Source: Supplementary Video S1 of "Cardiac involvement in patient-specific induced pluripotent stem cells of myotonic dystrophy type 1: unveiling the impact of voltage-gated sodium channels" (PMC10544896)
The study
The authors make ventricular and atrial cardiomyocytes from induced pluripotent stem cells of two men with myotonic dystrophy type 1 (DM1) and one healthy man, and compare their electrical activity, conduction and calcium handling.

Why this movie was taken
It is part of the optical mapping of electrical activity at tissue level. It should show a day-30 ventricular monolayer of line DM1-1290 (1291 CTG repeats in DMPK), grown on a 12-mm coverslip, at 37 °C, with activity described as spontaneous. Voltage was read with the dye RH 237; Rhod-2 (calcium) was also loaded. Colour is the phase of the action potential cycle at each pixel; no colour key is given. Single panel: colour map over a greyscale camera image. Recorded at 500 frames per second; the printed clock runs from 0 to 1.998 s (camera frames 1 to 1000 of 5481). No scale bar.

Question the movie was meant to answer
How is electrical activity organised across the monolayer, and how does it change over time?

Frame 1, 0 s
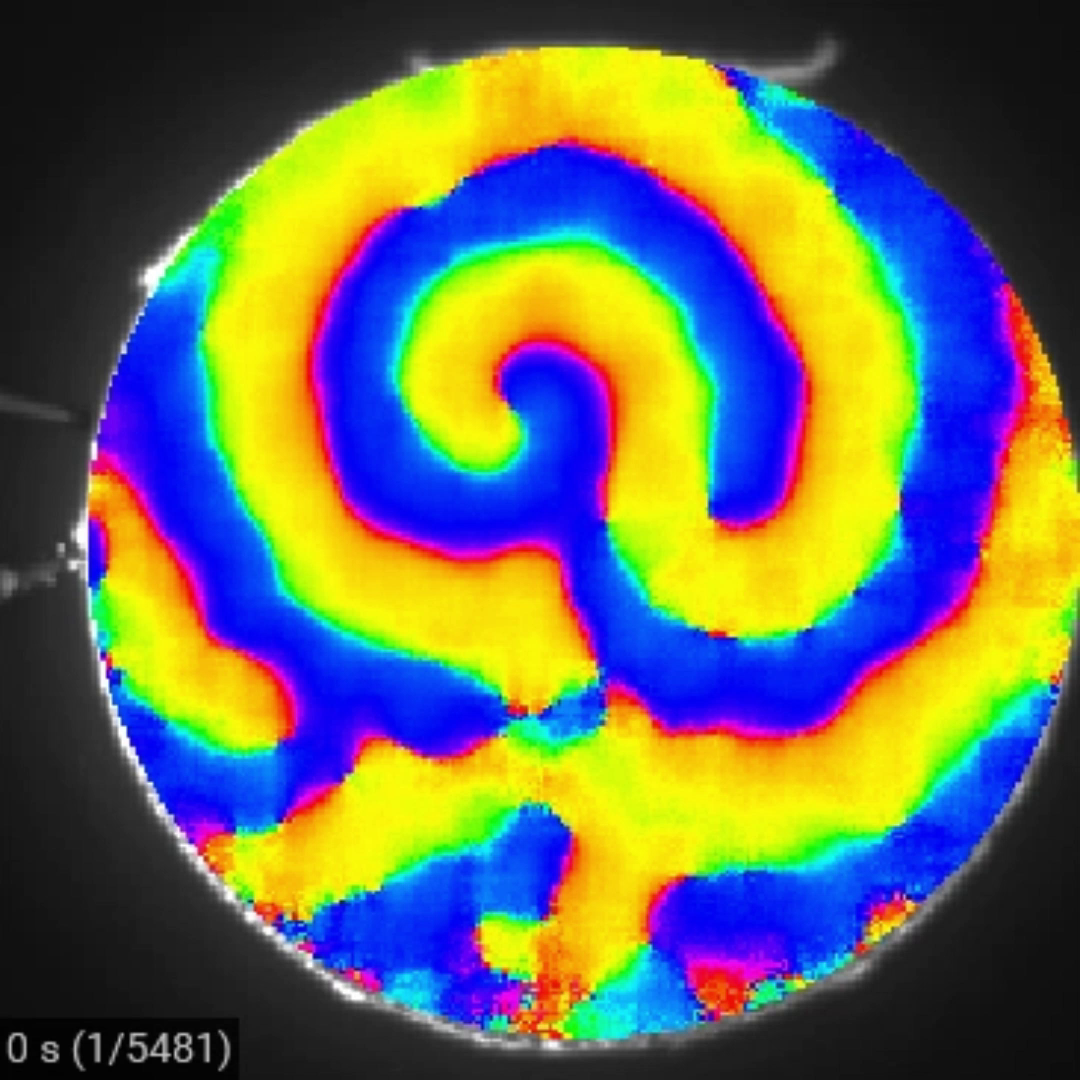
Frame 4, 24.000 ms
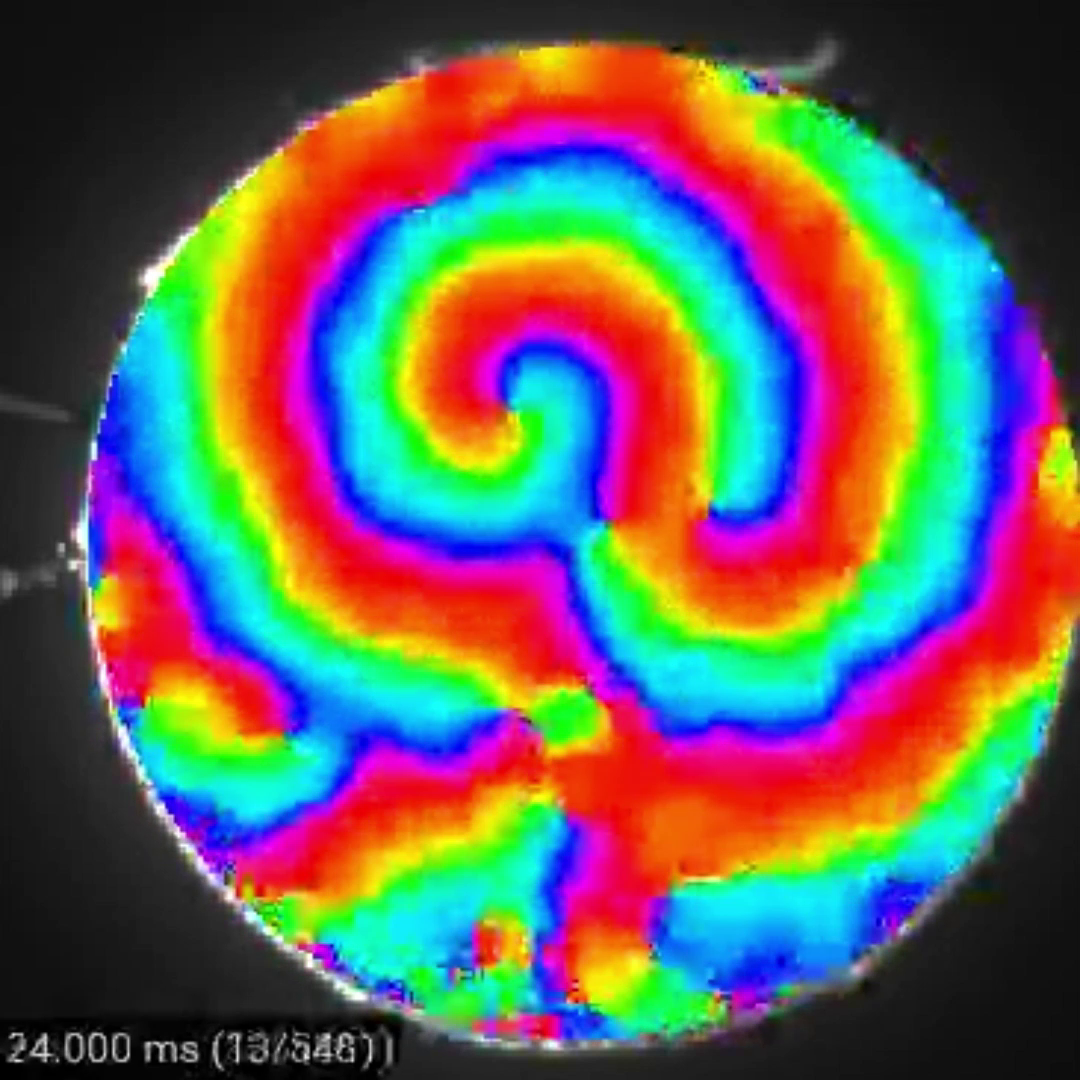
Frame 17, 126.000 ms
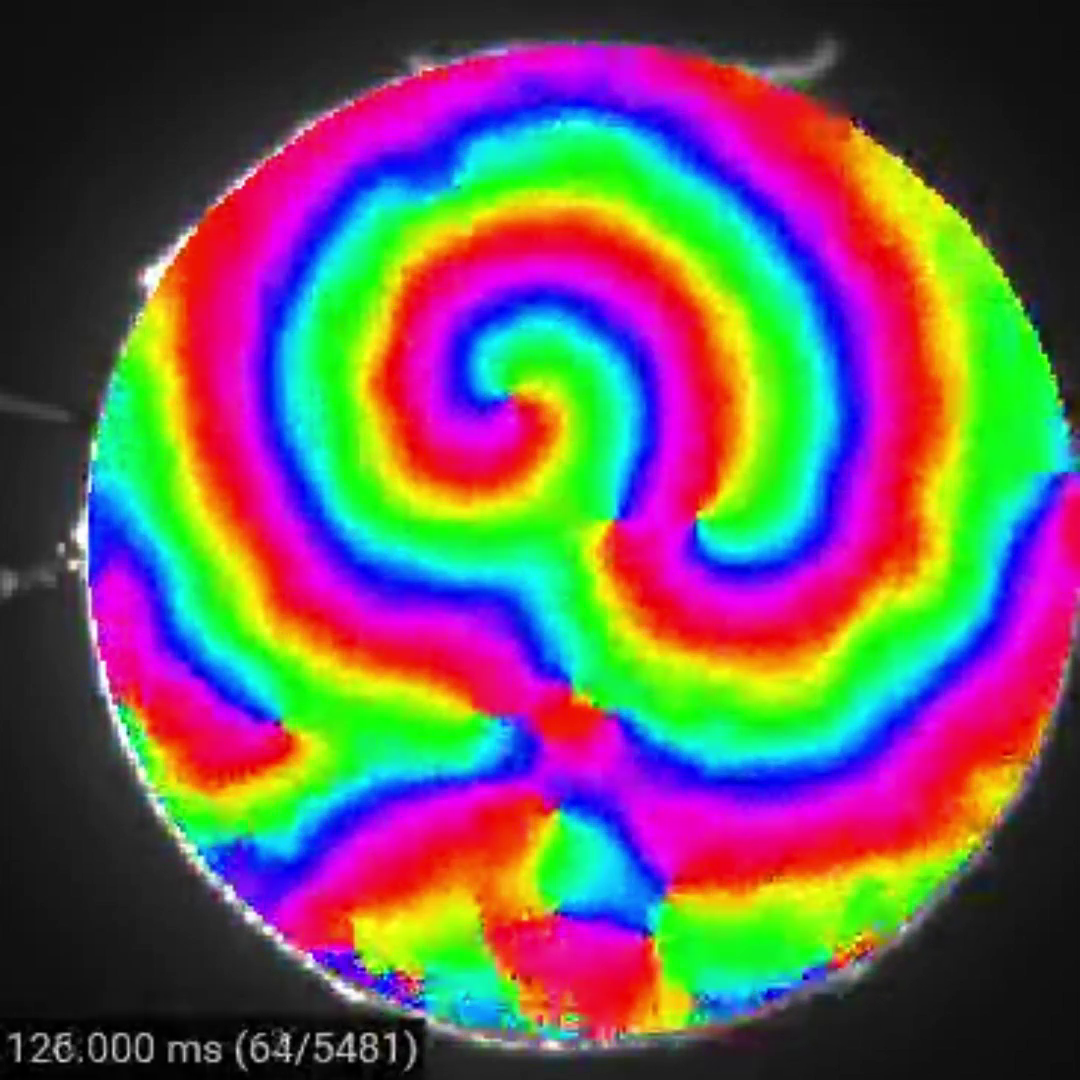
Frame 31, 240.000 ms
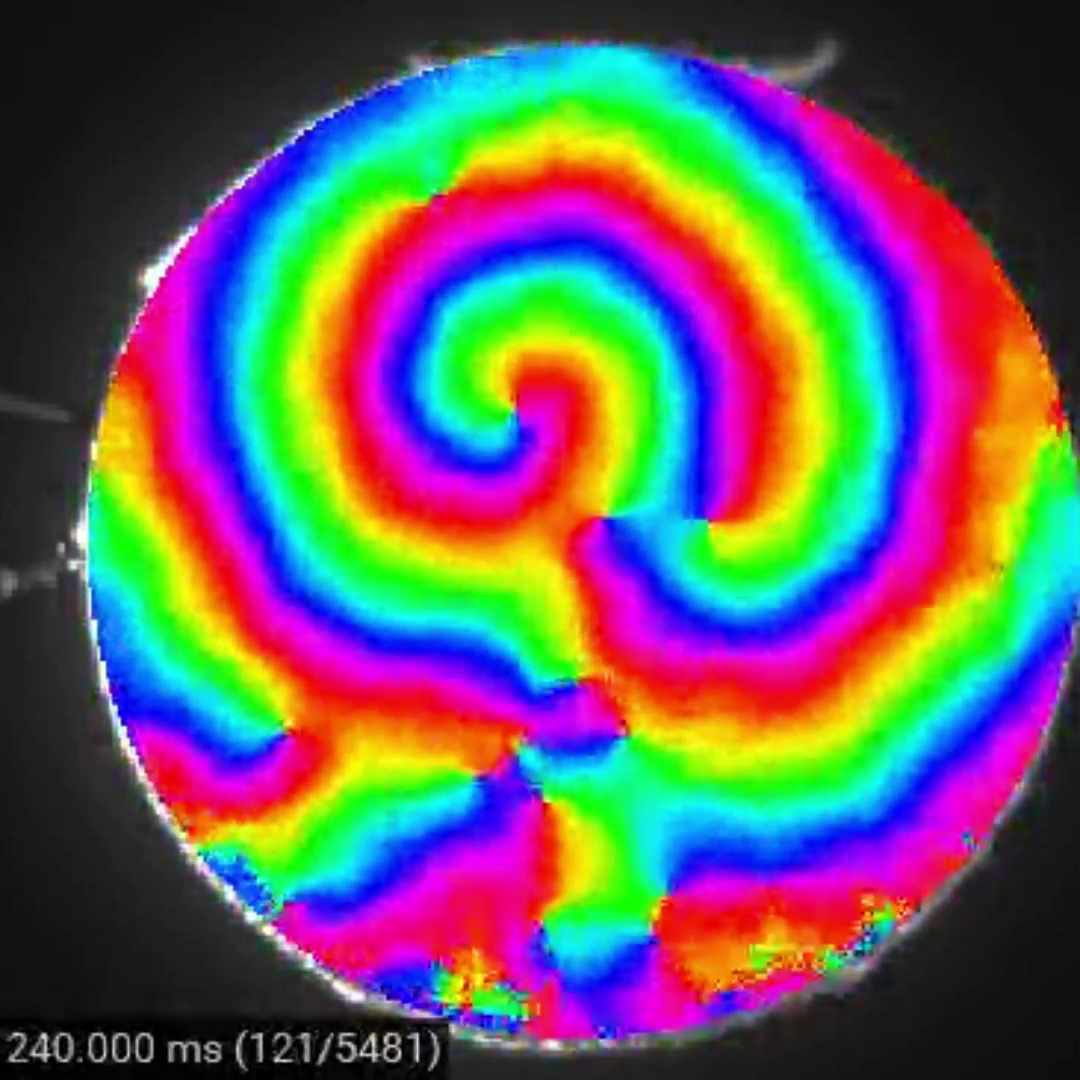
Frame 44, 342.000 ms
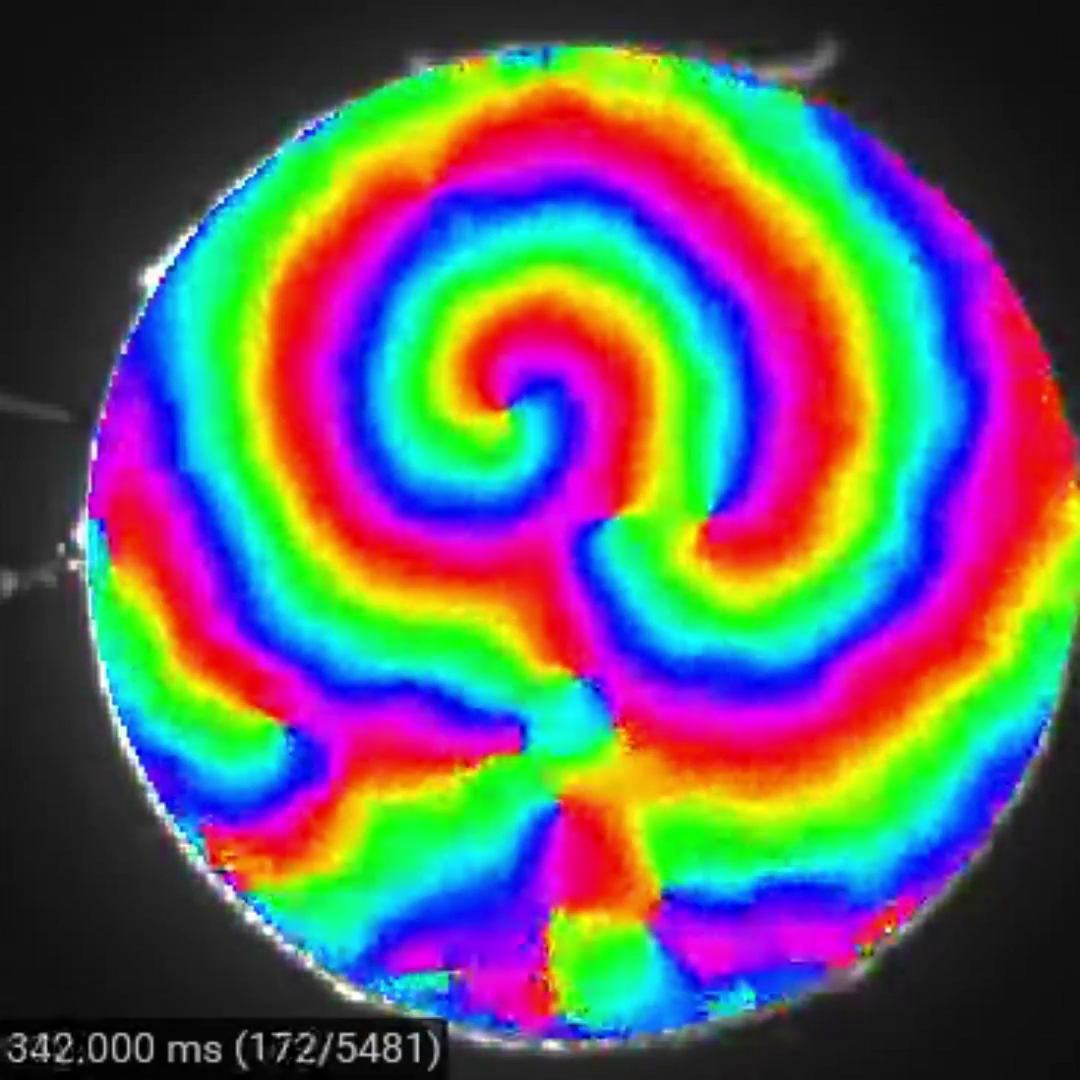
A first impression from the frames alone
A lower-rim region appears to cycle at half the sheet's rate (2:1 response, about 0.8 s per cycle). Frames: I followed one spot at the lower rim and used its place in the phase cycle. It passes the same phase near 0 s, again at about 0.80-0.83 s, and again at about 1.60-1.66 s, stepping through the intermediate phases only once each time. The sheet completes about two turns in each of these intervals. Sampled one sheet cycle apart, the spot alternates between roughly opposite phases: 222 ms, 1.024 s and 1.824 s resemble each other, while 624 ms and 1.422 s resemble each other and differ from the first set. As a result, a broad in-phase dome joins the tissue under the small patch at 678-798 ms and 1.480-1.576 s, but not at 280-340 ms, 1.08-1.13 s or 1.88-1.94 s. The tissue just to the right, directly under the small patch, keeps the sheet's rate. The notes recorded only that this tissue 'advances less' and is irregular. Established knowledge: excitable tissue driven faster than it can recover can answer every second wave or show 2:1 alternans. Inference: the region probably has longer refractoriness or weak input, so a step in beat rate, and not only a conduction delay, lies beside the 1:1 tissue. Phase must slip along that border, which could explain the irregular rim and help create local wavebreaks. An independent local pacemaker near 75 per minute is an alternative. The signal is weak here and the last half-rate cycle is noisier and patchier.

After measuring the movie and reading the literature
Rim patch cycles at about half rate
In one sheet of heart muscle cells from a patient with myotonic dystrophy, crossed by spiral waves 2.5 times a second, one patch about 1 mm wide at the lower rim steps through its displayed electrical cycle about half as often; it may be answering only every second wave, but its noisy signal leaves this open.

Almost the whole sheet follows the spiral waves one to one, at about 2.5 turns per second. One patch about 1 mm wide, at the lower rim, does not: it makes 2.4 turns while tissue to its right, left and above makes 5.0-5.1. Sampled once per sheet cycle, its phase reverses each time and returns after two. The dome that joins it to its right neighbour appears in cycles 2 and 4 and is mostly absent in 1, 3 and 5. The observation is confirmed, for 1 patch in 1 sheet over 5 sheet cycles.

The cause is untested. The decisive measurements (raw voltage and calcium traces over the full recording, and pacing) cannot be made from this movie, which shows phase and hides amplitude. Three results count against a clean 2:1 response. In the second half the best-fitting ratio falls to 0.42, and only 22% of the patch's 102 pixels still fit half rate, against 87% in the first half. The patch is noisy and touches a strip whose phase is meaningless. And smooth slow noise, under a filter I had to assume, can copy it: 5 of 480 simulated windows matched size, coherence and recurring pattern together, 4 of them in the worst-case setting. I had earlier read the internal phase pattern as a wave entering from above; the crossing order does not hold at every phase, so I withdraw that.

What favours biology is the combination: phase reversal for five cycles, a compact patch, and strictly 1:1 tissue a few pixels away. The sheet period of about 395 ms is also below the mean APD80 of this line at 1 Hz, 415 ms, although that should affect the whole sheet. I put a local every-second-wave response or near-complete alternans at 50%, slow noise at 33%, and a local pacemaker at 10%. A sharp step in rate is not shown: a Hilbert phase drops a beat once it shrinks to somewhere between 30% and 20% of its partner, so a gradual change would look abrupt. A link to wavebreaks is not shown either.

The paper does not report it. Figure 8C shows this sheet at one instant and takes its trace from 1:1 tissue; alternans is named only for the other line's atrial cells. Video2 has no such patch. The nearest paper opened is a simulation in which a spiral drives a longer-refractory region into every-second-wave block. What would be new is one possible example in a human DM1 sheet, with nothing tying it to the disease.

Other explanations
1. Slow noise or baseline drift winning in weak-signal tissue, about 33%. FOR: the patch adjoins an incoherent rim strip. In a worst-case null (steep noise, smooth in space, high-passed at 1 Hz) 62 of 120 windows gave a half-rate blob of >=80 px, 18 of these with lock >0.9, 12 with a recurring gradient (r >0.85), and 4 with both; over four noise settings 5 of 480 windows had both. So noise can copy every feature, if rarely. AGAINST: unfiltered or milder noise gave at most 19 px, apart from beta-2 noise with a 0.5-Hz cut at 50 px. The movie's filter is unknown and the thresholds were set after seeing the data. Tissue 3-5 px away stays strictly 1:1.
2. Independent local pacemaker near 1.2 Hz, about 10%. FOR: the rate drifts off exact half, and sheets of this line beat spontaneously at 0.6 Hz. AGAINST: 1:1 tissue on three sides should overdrive it unless coupling is poor (established knowledge).
3. Motion, light mixing or other processing, about 7%. Spontaneous activity was recorded before blebbistatin, so motion is possible. Mixing two opposite 1:1 signals should not give half rate (inference). The grey surround is static but may be a fixed picture, so this does not exclude motion.

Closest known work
Nearest: PMC4935945 (passages opened), a simulation in which a spiral wave drives a longer-refractory region and each second wave is blocked, called well known, with a 1:2 frequency map. Same: re-entry beside a half-rate region. Differs: a model, and the block region spreads; ours shows no visible spread in 2 s.
PMC11458432 (passages opened): paced cultured cardiac tissue with regional alternans, local block, then spirals. Differs: paced, calcium signals, no half-rate patch beside ongoing re-entry in the passages read.
PMC3465829 (passages opened): review; atrial tissue that cannot follow 1:1 forms well-demarcated frequency domains. Same principle, whole atria.
PMC7844414 (passages opened): earlier DM1 iPSC cardiomyocyte sheets, slow conduction under pacing; no spiral waves, alternans or 2:1 response in sheets in the passages found.
PMC11666346 (listing only): isoproterenol-induced alternans in human iPSC cardiomyocytes.
Left as new: one possible example in a human DM1 sheet.

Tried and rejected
- 'Noise never matches the patch': my smaller null (0 of 180 windows) suggested this, but that run used >=100 px and already held an 87-px near miss. The larger null with >=80 px found 5 of 480. Claim withdrawn.
- 'A wave enters from above': withdrawn; crossing order depends on the phase chosen.
- Exact 2:1 locking throughout: rejected for the second half.
- Half rate across the lower rim: rejected; outside the patch the rim is 1:1 or incoherent.
- Border slip as evidence of wavebreak: the patch slips 2.4 turns against its neighbours, which follows from the rate difference alone. Net phase charge around it switched only between -1 and 0.
- Repeated frames: none.

